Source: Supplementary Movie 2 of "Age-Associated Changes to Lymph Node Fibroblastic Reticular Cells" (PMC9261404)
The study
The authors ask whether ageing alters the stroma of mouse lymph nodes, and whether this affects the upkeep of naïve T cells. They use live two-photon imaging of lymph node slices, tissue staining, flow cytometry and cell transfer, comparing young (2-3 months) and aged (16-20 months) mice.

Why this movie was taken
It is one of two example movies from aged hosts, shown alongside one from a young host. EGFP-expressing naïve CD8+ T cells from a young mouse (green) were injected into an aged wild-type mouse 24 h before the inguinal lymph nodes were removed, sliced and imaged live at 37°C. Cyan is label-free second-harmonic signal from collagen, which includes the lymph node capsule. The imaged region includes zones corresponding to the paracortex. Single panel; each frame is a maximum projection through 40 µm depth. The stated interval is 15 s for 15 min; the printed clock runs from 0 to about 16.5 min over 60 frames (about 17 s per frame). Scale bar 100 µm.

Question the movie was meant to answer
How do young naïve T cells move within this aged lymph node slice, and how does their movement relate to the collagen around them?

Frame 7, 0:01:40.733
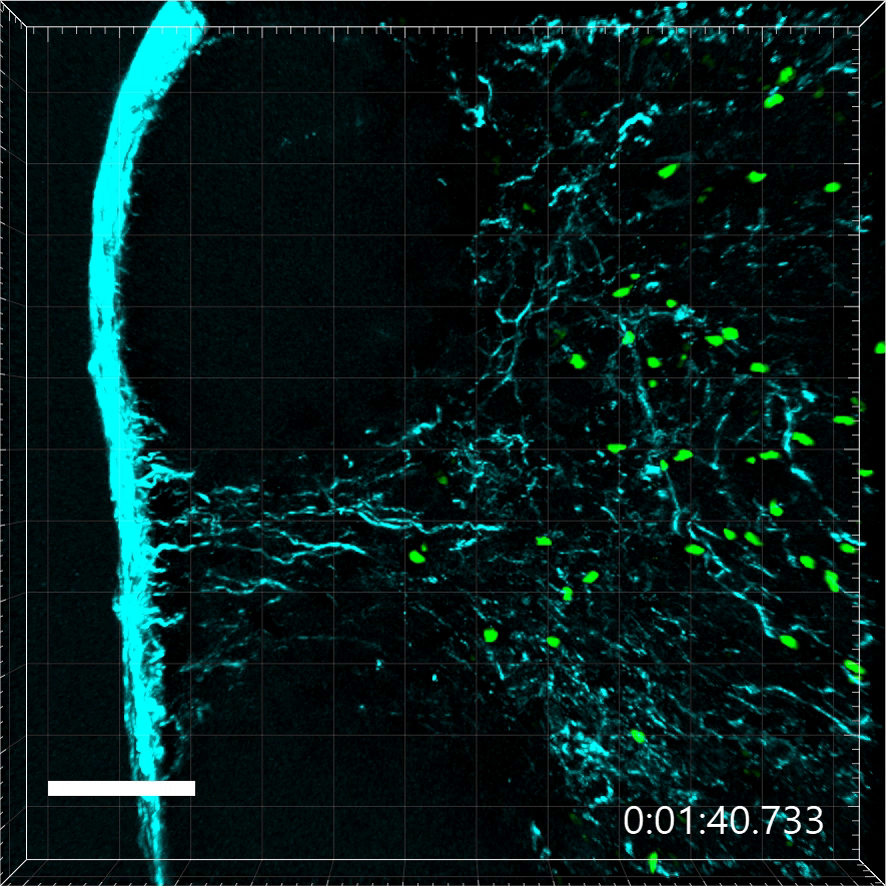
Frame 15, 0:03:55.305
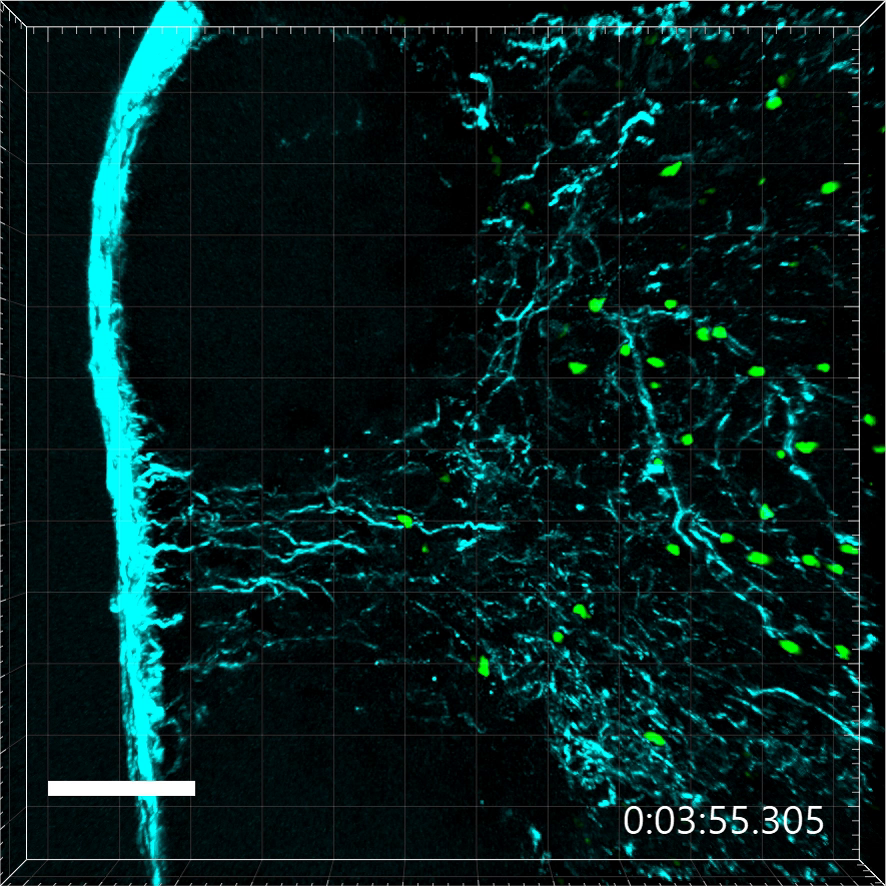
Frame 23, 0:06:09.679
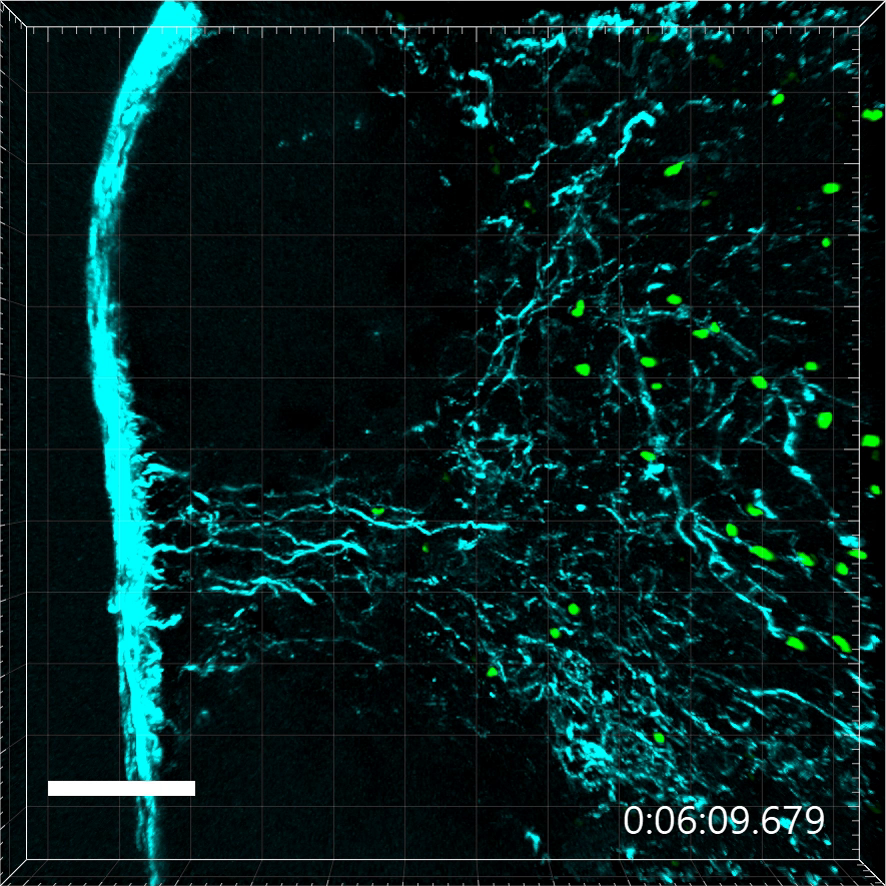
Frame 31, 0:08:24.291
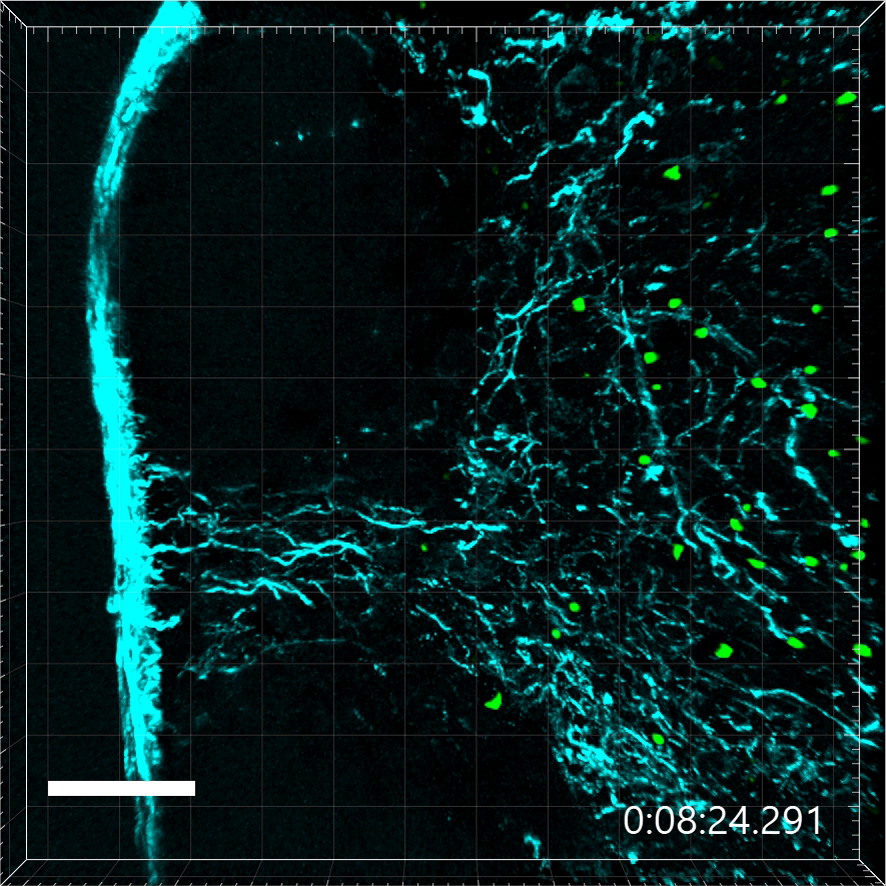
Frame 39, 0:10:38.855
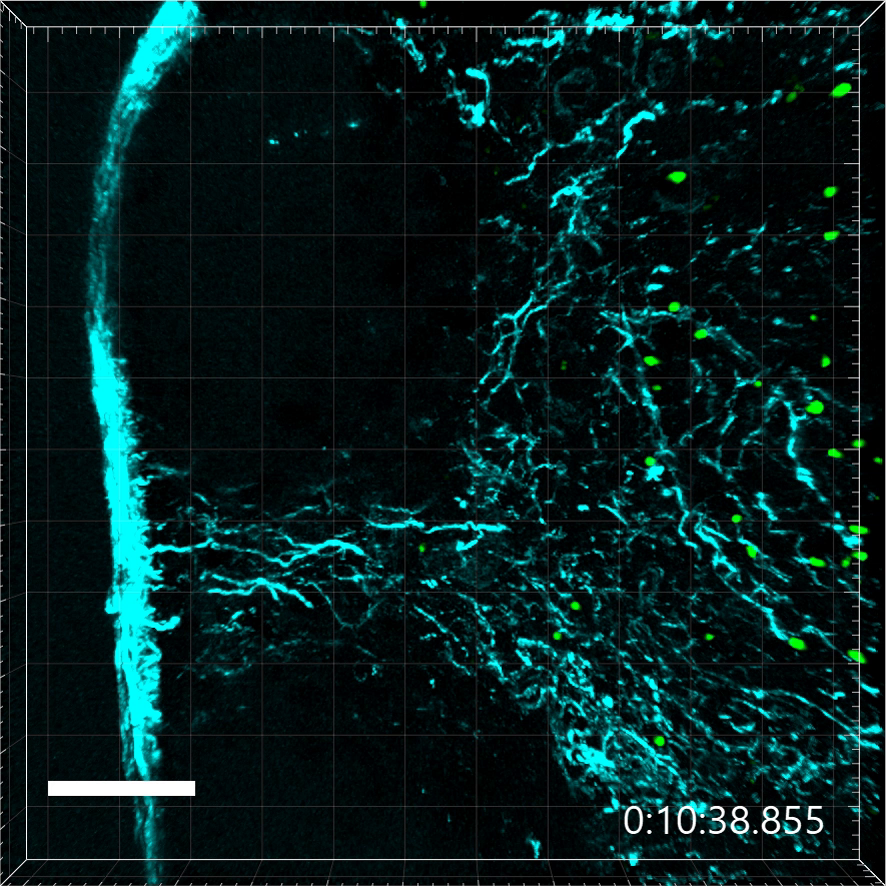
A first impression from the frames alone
Evenly spaced row of collagen spots may be one oblique fibre sampled by discrete optical planes, giving an internal gauge of focal drift. Seen: two to five spots lie in a row inside the otherwise collagen-free follicle, with near-even spacing of roughly 18 µm. They brighten and dim individually while the row slides slowly, by roughly 15 µm at its capsule-side end and less at the other, while the fibre clump at the follicle edge stays put. Inference: even spacing with collective sliding is what a maximum projection would give for one slanted fibre cut once per optical plane. The slide of somewhat less than one spacing would then mean local drift of less than one z-step. This differs from the summary's idea of several slanting fibres or parallel conduits. Slightly uneven slide suggests curvature or tilt. Either way, a collagen fibre crosses a follicle, where fibrillar collagen is normally sparse.

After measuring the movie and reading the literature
Sliding collagen dots mostly reflect focal drift
A real row of four to five collagen dots slides through an otherwise collagen-free zone of one aged lymph node slice, probably because slanted collagen drifts through focal planes set 5 µm apart, but two of the four tracked dots move clearly off the row, so a single slanted fibre acting as a focus gauge is not established.

The deciding test cannot be run from this file: a projection does not say which focal plane each dot lies in. What follows concerns one row in one movie.

Beneath the capsule of this aged lymph node slice lies a dark, nearly collagen-free area, probably a B-cell area, though nothing stains it and the paper says aged B-cell areas lose their shape. A row of collagen dots sits in its upper part. The dots are real: four are tracked through 37-56 of 60 frames, and neighbouring strips are empty. They stand 16-20 µm apart. That is more even than chance, but only if close companion dots beside two of them are ignored.

The row slides toward the capsule by about 15 µm at its capsule end and 9 µm at the other. The fibre clump at the zone edge shifts about 5 µm and other nearby pieces less; a faint spot near the row keeps its horizontal position. The slide speeds up as the upper-left capsule fades. Together these point to focal drift or tilting rather than sideways tissue movement; the cause itself is inferred.

The sampling half of the reader's idea is sound. Planes were 5 µm apart. A simulated fibre tilted to give this spacing appears as separate dots with dark gaps, and the real gaps are about as dark as parallel strips.

The 'one fibre' half is not established. Dots from a fixed fibre should slide along the row. Uncorrected, all four move 19-53° off it. After removing the rise of the one local reference spot, C and D come within 10°, which fits one fibre, but A and B remain 31-41° off. A single fixed curve fits poorly unless the area rises by about twice what that reference shows. A and B are also the dots with travelling companions. Dot length does not decide it.

I favour a slanted structure of more than one strand, or a curved sheet, drifting through coarse planes with slight deformation (about 55%); one fibre is about 28%. A drift of 2.5-4 µm follows only if each spacing is one step, so the dots are not a calibrated gauge.

No chain of four was found in either other movie, but the detector is weak (3 of 12 windows in this one) and neither has a matching region. Figure 1B shows the dots without comment. Sparse collagen-supported channels in mouse B-cell areas are known (PMC6922347), as is drift in such imaging (PMC4334969). Little new biology is left.

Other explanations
1. One fibre, once per plane, as stated (about 28%). For: near-even spacing, 5 µm steps, dark gaps, slide below one spacing, and 2 of 4 spots (C, D) within 10° of the row after removing the faint spot's rise. Against: 2 of 4 (A, B) stay 31-62° off. One fixed curve leaves 3.4-3.9 px in y, 2.4-3.3 px after landmark drift; a shared upward shift near 12 px is needed for 1.7 px, but about 5 px is the most seen nearby. A local tilt or bulge larger at the capsule end could rescue it. Spot length is ambiguous: half-maximum widths along/across A 5/4.5, B 4/4.5, C 7/5.5, D 6/6 px versus simulated 7-11 px; by second moments 3.7-5.0 µm along and 2.6-3.8 across versus 4.8-7.4 µm along. Display clipping shortens measured values.
2. Several separate slanting fibres or conduits, one spot each (about 12%). For: similar off-row tracks; each spot keeps its size and companion; tails across the row in some frames. Against: even spacing would be chance, and a shallow fibre crossing several planes should make its own chain.
3. In-plane tissue movement alone (about 4%). For: a common translation leaves only 1.5 px. Against: landmarks move much less. A partial contribution is likely.
4. Noise, grid or compression (about 1%): continuous tracks, empty reference strips.

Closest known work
Nearest: PMC6922347 (passages opened), mouse lymph node conduit map. Collagen-supported conduits are very rare in B-cell zones but a few descend from the subcapsular sinus as sparse, short parallel channels. Same: sparse collagen strands in a subcapsular zone. Differs: WGA tracer in whole nodes, no aged SHG, no sliding dots. What is left as new is only a possible aged example and the dotted, drifting look, which is a sampling effect.
PMC4334969 (passages opened): two-photon lymph node imaging; calls drift a major problem, corrects it with autofluorescent particles and notes static structures as an earlier proposal. Differs: no oblique fibre as z gauge.
PMC7318612 (abstract opening only): z-motion correction in two-photon brain imaging from a reference volume. PMC9207403 (abstract opening only): swine conduits.
No paper using an oblique collagen fibre as a drift gauge turned up in seven searches; a limited search.

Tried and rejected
Frame-to-frame jitter shared between spots (expected from rapid z vibration): r -0.09 to 0.23, no support, near localisation error. Faint linking between spots: not clearly above parallel strips. My first claim that all four spots move off the row was narrowed to two of four after removing local rise. First landmark script failed on a software argument, replaced by template matching. Rightward extension of the row to x=373 and 405-425: detector hops between objects, not used. Capsule outer edge at y=230 untrackable as it fades. A first combined detector script returned nothing and was rerun as checks.

